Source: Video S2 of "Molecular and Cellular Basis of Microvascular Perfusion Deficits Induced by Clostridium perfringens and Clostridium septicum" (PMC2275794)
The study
The authors use intravital microscopy of the exteriorised cremaster muscle in living, anaesthetised male BALB/c mice to test how culture supernatants of Clostridium perfringens and C. septicum, from wild-type and toxin-mutant strains, act on the microcirculation.

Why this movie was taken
It is the wild-type C. perfringens (strain JIR325) case, to be compared with muscle given culture medium (TPG) alone. The muscle was superfused for 60 min with filtered culture supernatant diluted 1:1 in bicarbonate buffer. A bolus of sodium fluorescein was then injected intravenously and filmed shortly afterwards by epifluorescence (20x objective, low-light video camera). Fluorescein appears white and marks vessels that are carrying flow; it is a small molecule that clears quickly from the circulation. Single greyscale panel. Several areas of the same muscle are shown in turn, so changes of view are not tissue movement. The printed clock runs from 03:08:05 to 03:08:14 (about 9 s), date 26-04-05. No scale bar.

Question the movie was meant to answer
Which vessels of the muscle, large or small, contain fluorescein after 60 min of this supernatant, and how many?

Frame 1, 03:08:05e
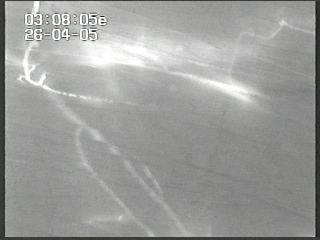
The cremaster is a thin sheet of striated muscle in which arterioles branch down to capillaries, normally a dense set running parallel to the fibres, and venules collect the blood again. Fluorescein, carried in plasma, should sweep through all three within seconds of injection, so its distribution reports which branches still receive blood. The experiment asks how much of that network stays open after an hour under wild-type C. perfringens products; in other work, this species' alpha-toxin makes mobile aggregates of platelets and neutrophils that progressively occlude muscle vessels (PMC10641792).

Here, dye reaches some larger vessels but very little of the capillary bed. One vessel, probably a small arteriole, is strongly filled, yet its side branches end as short stubs. Its continuation narrows into a broken column that fades out along the fibre direction, as if plasma were separated by packed cells or aggregates, or were entering only slowly. Fainter vessels, perhaps deeper or venular, branch across the muscle, and a thin tortuous one is faintly filled elsewhere. Most fibres between them have no filled capillaries alongside. The diffuse bright patch along some fibres may be leaked dye or out-of-focus vessels. A single early frame cannot distinguish blocked capillaries from ones the dye has not yet reached.

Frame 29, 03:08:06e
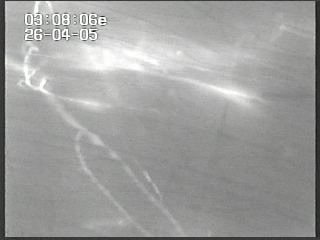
The thin branch leaving the bright vessel is a perfused capillary or terminal arteriole: its dark gaps and dye-filled segments travel steadily outward along the fibres. The pattern keeps its order as it moves and runs two to three times faster in the second half of this interval, as expected of red cells passing in file between plugs of plasma, which weakens my earlier suggestion of fixed aggregates. The outward direction also supports calling the bright parent an arteriole. A soft halo grows around the branch's middle stretch. Fluorescein is small enough to cross even healthy capillary walls, so dye may be entering the interstitium, but the fibres soften at the same time and defocus could account for much of the halo.

The neighbouring side branches stay short stubs although their parent is full of dye, and no new capillaries fill between the fibres. That favours closed or very slow branches over dye that simply has not arrived, but cannot distinguish constriction from plugging. The thin tortuous vessel dims, through dye washout or defocus, while the larger branching vessels remain faintly filled.

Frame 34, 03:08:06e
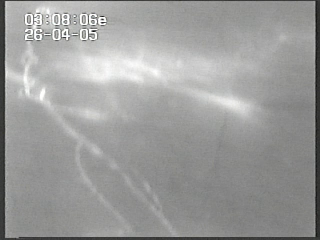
The perfusion pattern does not visibly change over this fraction of a second: the strongly filled small vessel, its short side branches and the larger forked vessels all still hold fluorescein, and no new capillaries appear between the fibres. The fibre texture and vessel edges soften together across the muscle, so the focal plane is moving, and the fading of the thin fibre-parallel branch cannot be read as lost flow.

This qualifies my earlier reading of the halo: defocus alone now broadens it, so its growth is weak evidence for dye entering the interstitium. One side stub stays crisp while its parent and neighbours blur, so these branches lie at different depths. Some stubs may therefore end only because the vessel dives out of focus, which weakens the case for closure there. The sparse capillary filling seen while the fibres were sharp still suggests poor capillary perfusion, probably from upstream constriction or plugging, which this interval cannot separate.

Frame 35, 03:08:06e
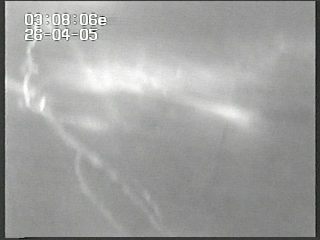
The network's perfusion does not visibly change over this fraction of a second. The same few larger vessels hold fluorescein, and no capillaries fill between the fibres. The view shifts along the muscle while the focal plane keeps moving, so the two streaks inside the bright band blur into one haze. This is not good evidence of further leak into the interstitium.

The forked vessels keep their bright segments and intervening gaps at the same places along the vessel, as they have since the start. Features that stay put this long probably belong to the vessel, through uneven width, branch origins or dips in depth, and say nothing about speed: brisk flow through such a lumen would look the same at this frame rate, as would a stalled column. They therefore differ from the travelling gaps I read as red cells in the thin branch. The strongly filled vessel stays narrow and crisp while the band blurs, so it probably lies at a different depth.

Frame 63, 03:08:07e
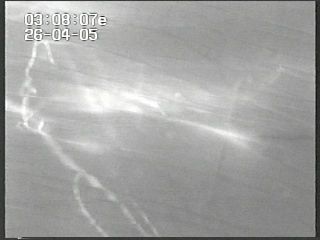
Flow continues in the few open vessels while the capillary deficit becomes more convincing. Whenever the thin branch is in focus, dark gaps still travel outward along it, so its red cells have not stopped. In the strongly filled vessel, faint light and dark patches move from its hairpin bend toward the stubs and the branch, which fits an arteriole feeding them. Its second limb, now clear of the clock, was previously hidden and is not newly filled.

With fibre edges crisp again, almost no other dye-filled capillaries run between the fibres, although the larger forked vessel still holds fluorescein. Blur alone therefore cannot explain the missing capillaries, and closed or barely flowing branches become more likely.

The hazy band resolves into streaks parallel to the fibres, so some of its dye lies at fibre level, probably in the spaces between fibres or in short vessel segments. The streaks do not lengthen, giving no sign of fresh leak. The forked vessel keeps a bright, wider segment just past the branch point, again a fixed feature that does not reveal its flow.

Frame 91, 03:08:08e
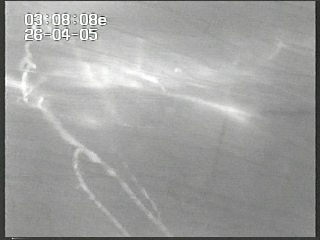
The muscle's perfusion pattern holds through this second: the thin branch beside the bright arteriole still passes dark gaps outward, but fluorescein does not advance into other capillaries. The view moves along the muscle late in the interval, showing more of the forked vessel. Its limbs continue as dye-filled columns, and the thin side limb runs back to meet or cross the main one, yet the newly shown fibres also lack filled capillaries, so the deficit is not confined to one patch.

Bright swellings just past the fork and farther along the limb keep their spacing as the view moves. They therefore probably reflect the vessel itself, through uneven lumen width, branch origins, local constriction or wall-bound aggregates. Blood could be moving steadily through such a lumen without showing here, so the beading is not evidence of stasis.

A thin dark line crossing the fibres holds its place and could be a vessel containing red cells but no dye, though a nerve or tissue fold is possible. Faint cross-fibre bands become clearer, probably through focus rather than filling. The streaked haze does not spread, giving no sign of fresh leak.

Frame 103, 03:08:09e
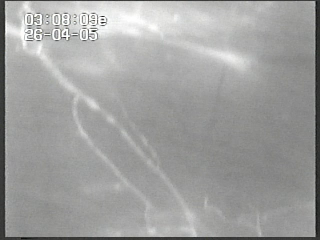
The forked vessel belongs to a larger connected network that still holds fluorescein, while the capillaries between its limbs remain almost unfilled. As the view moves along the muscle, both limbs continue to a cross-running group of dye-filled vessels bearing short, kinked twigs. They may form an arcade of arterioles or a converging set of venules; without visible flow direction, I cannot say which. Dye has therefore reached well along the larger branches, which makes late arrival a weaker explanation for the empty capillary bed and favours closure or very slow entry at the small branches.

The newly shown fibres also lacked filled capillaries while they were briefly sharp. The two swellings beyond the fork keep their spacing through the move and refocusing, again fitting an uneven lumen. The limbs' finer beading smooths only as focus drifts, so it does not show a change in flow. The thin side limb does run into the main limb's course, but a true junction remains unproven.

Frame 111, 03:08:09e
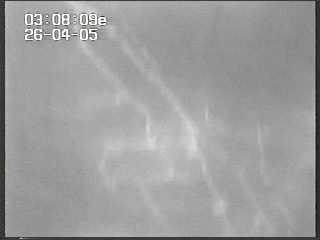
The larger vessels here form closed, dye-filled loops, so plasma has reached well into this network although most fibres beside it still lack filled capillaries. As the view moves on and is briefly sharp, the two limbs of the forked vessel are linked by cross-connections with a small loop beyond. The main limb continues past them, narrower, to another bright swelling. Such loops could let blood pass between larger vessels while bypassing the capillaries, but no flow direction is visible, so arteriolar arcade and venular network both remain possible.

Small filled vessels cluster around these links, while the fibres on the other side of the main limb stay empty even when sharp. The capillary failure is therefore patchy, probably set branch by branch through constriction or plugging upstream. The thin side limb curves into the main limb, making a true junction more likely. The later fading accompanies defocus and is not evidence of dye washout; the dark line still takes up no visible dye.

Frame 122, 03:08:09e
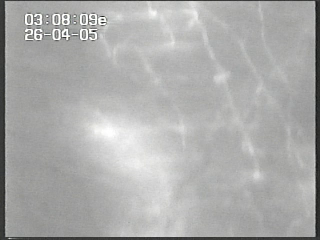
The muscle still holds fluorescein in a connected set of small vessels, with no dye advancing into the capillaries, but a bright diffuse patch now lies beside them. It came into view as the field moved and keeps its distance from the nearby small vessel crossing, so it was already there. It stays hazy while neighbouring vessels turn crisp, so general defocus does not explain it. It may be a larger dye-filled vessel lying deeper, which its curved course suggests, or fluorescein pooled in the interstitium after leak; with no sign of spread, I cannot say which.

The main limb's dye column beyond the first swelling passes another and fades just after a bright bulb. These swellings keep their spacing, favouring an uneven lumen or the origins of side branches. An obstruction at the bulb would fit, as would the vessel diving deeper.

Thin vessels also fill and interconnect on the far side of the main limb, so the emptiness I described there is only local. Most fibres still lack a regular set of filled capillaries.

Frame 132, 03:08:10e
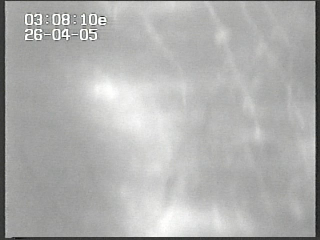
The larger vessels still hold fluorescein, but filled capillaries show only for short distances. As the fibres came into focus, several short dye-filled twigs appeared running along them from the main limb and its neighbours, probably capillary entrances or small terminal branches. Most fade out quickly, and the fibres on the far side of the bright patch stayed empty even when sharp. Dye that ends this close to its parent vessel could mean slow or blocked entry, but the twigs may also dive out of focus, and this moment is too short to show whether their contents move.

The bulb now looks like a side-branch origin, and the main limb continues faintly past it, so my suggestion of an obstruction there is weakened. The nearest swelling likewise resolved into a kinked stub, so local branching explains part of the uneven outline. Between the main limb and the patch runs a faint dark, vessel-like shadow.

The patch's core sharpened into streaks along the fibres, placing some dye at fibre level, between fibres or in small vessels. Its broader haze continues toward a second bright area that came into view, so a deeper large vessel remains possible. The final blurring is defocus, not washout or fresh leak.

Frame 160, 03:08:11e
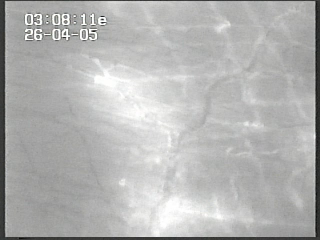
The main limb carries brisk flow: a bright plug of dye-bearing plasma runs down it, away from the fork, to the bulb in about a tenth of a second, with a darker column close behind it. A kinked twig near the bulb brightens immediately afterwards. The limb is therefore probably a small arteriole delivering blood toward the fibres, and its fixed swellings were never evidence of a stalled column. Flow this fast would leave the limb looking unchanged in most frames.

As focus settles on a different level, a winding vessel stands out dark against the glow, probably because its red cells absorb light and little dye lies in its focused part. Its shadow was already faintly present, so it did not empty now. It could be a venule collecting blood that carries little dye, or a plugged vessel; its contents are sharp too briefly here to tell. Thinner dark lines cross the unfilled fibres and may be similar vessels, though nerves or folds are possible.

The bright patch resolves into a blunt, strongly filled segment with fine branches and an irregular continuation toward the dark vessel, so much of the patch was a blurred filled vessel. Streaky haze remains nearby, leaving some leaked dye possible. The main limb dims through defocus, not washout; still no regular capillary set is filled.

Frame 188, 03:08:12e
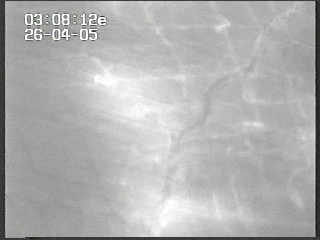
The winding dark vessel is carrying blood, not holding a stalled column. While it is sharp, light and dark mottles stream from its filled continuation through the dark stretch toward its lower end, crossing that stretch in roughly a second. The boundary with the filled continuation stays put because cells pass through it: depth, focus and red-cell content set its contrast, so a dark look does not mean lack of perfusion.

Small channels join it. In the short fibre-parallel segment beside it, a dark gap leaves the bright beads and travels into the winding vessel over about 0.4 s, so this capillary is emptying into it. The continuation of the blunt bright segment also streams toward it. Among the fibres near its lower part, a bright spot swells, stretches into a hooked streak toward the vessel and vanishes in about 0.3 s, a plug of dye-bearing plasma released through a curved capillary. Channels converging with flow toward the larger vessel identify it as a collecting venule.

The capillary bed is thus sparse but not dead: a few capillaries deliver blood in pulses, while most fibres still show none. The later softening of the fine branches is defocus, not lost perfusion.

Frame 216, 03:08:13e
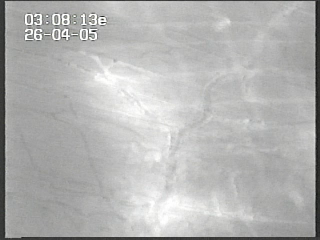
Flow through the venule continues and quickens, yet the capillary bed does not visibly recover. As focus returns, mottles again stream down the winding vessel toward its lower end, moving faster by the end of the interval than when they first sharpened. They may be red-cell groups or circulating aggregates, which this contrast cannot separate. The vessel still looks dark because of the blood in it, and its late paling accompanies a focus shift.

The hooked capillary near its lower part discharges again: a bright spot builds for about a third of a second, stretches toward the venule and is gone. Dye-bearing plasma thus reaches the venule in intermittent plugs by a repeated route, which argues against drifting material above the muscle. In the short fibre-parallel segment, beads and gaps also keep advancing toward the venule.

Fine dark lines among the unfilled fibres sharpen into a branching set in which nothing moves. Small vessels holding stationary blood would fit, although nerves branch too.

The bright blunt segment resolves into a fork with fine limbs, so branching explains its outline. Its continuation, a dark core with bright edges, streams toward the venule, so the core is probably a moving red-cell column. No regular capillary set fills.

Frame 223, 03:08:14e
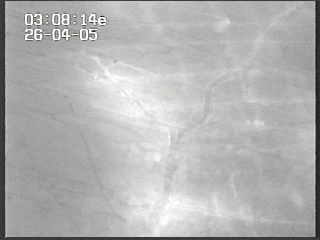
Flow persists in the venule and a few small channels, although most of the capillary bed still lacks dye. Among the fibres near the lower part of the winding vessel, the hooked capillary releases another plug: a bright spot strengthens, becomes a short streak bending toward the venule and is gone within about a quarter of a second. Repetition along the same path makes a curved capillary delivering pulses of plasma the likely explanation. In the short fibre-parallel segment, beads merge and separate as a gap passes through them toward the venule, so this is slow, uneven onward flow.

Mottles still stream down the winding vessel. Its upper limb looks pale-cored with dark edges where it meets its filled continuation, so the contrast between the two depends partly on focus; its lower stretch remains dark. The fine dark branches keep their paths and show neither dye nor movement.

The muscle thus ends with flowing larger vessels on both sides of the capillary bed but only isolated, intermittent capillaries linking them. This fits constriction or plugging upstream of most capillaries, which this movie cannot separate.

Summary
The cremaster's arterioles feed capillaries running along the muscle fibres, and venules drain them; plasma fluorescein shows which vessels receive blood. After an hour of wild-type supernatant, dye reached larger branches but little of the capillary bed. At 03:08:05 a strongly filled arteriole gave off short stubs and one beaded branch, whose gaps travelled outward and kept doing so to 03:08:08. Fibres sharply focused at 03:08:07 still lacked other filled capillaries. From 03:08:08 to 03:08:10 the view moved along a forked vessel into dye-filled cross-connections and loops, with scattered short twigs along the fibres; at 03:08:10 a dye plug ran down the main limb in about a tenth of a second, so this limb flows briskly toward the fibres. From 03:08:11 a winding dark vessel carried streaming mottles and received several small channels, so it is a flowing collecting venule. One hooked capillary sent a plug of plasma toward it three times between 03:08:11 and 03:08:14. Perfusion is thus patchy and intermittent at the capillary level, fitting constriction or plugging upstream, which the movie cannot separate. Much apparent fading and spreading of dye was focus drift.

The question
Fluorescein lies mainly in larger vessels: about four or five in the first field, then a connected set of limbs, loops and thin vessels. Filled capillaries are few, appearing as one beaded branch, short twigs or isolated segments rather than a regular parallel set. A line across sharp fibres meets 0 to 3 filled vessels here, against 5 to 8 on somewhat longer lines in the companion TPG movie, which supports a real deficit. Clocks 03:08:05 and 03:08:07 show it best; 03:08:09 shows the filled network, and 03:08:11 to 03:08:14 the draining venule. Exact counts are unsafe because depth, focus and field change, and the comparison is one muscle against another. Lack of dye contrast is also not lack of flow, since the dark venule was moving.

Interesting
Blood flows on both sides of a mostly unfilled capillary bed: a brisk arteriolar limb (03:08:10) and a streaming venule (03:08:11 to 03:08:14). Loops between larger vessels (03:08:09) could let blood bypass capillaries, or be normal arcades. I am confident of the flow and the loops, but not of shunting. Labelled red cells tracked through the loops would test it.

The venule's mottles move and speed up. They may be ordinary red-cell groups or mobile platelet and neutrophil aggregates, which alpha-toxin produces in other work (PMC10641792). Platelet, leukocyte and red-cell labels at fixed focus would separate these; a vasodilator would help separate constriction from plugging.

Capillaries that remain open fill in pulses, with a spot that builds and then releases. A temporary plug giving way, or arteriolar vasomotion, could cause this; imaging for minutes, in supernatant and TPG, would show whether the rhythm is normal.

Streaky haze lies along some fibres (03:08:07, 03:08:11). It could be dye between fibres, or blurred vessels. Confidence in leak is low, and fluorescein crosses healthy walls anyway. A large fluorescent dextran would test for increased permeability.

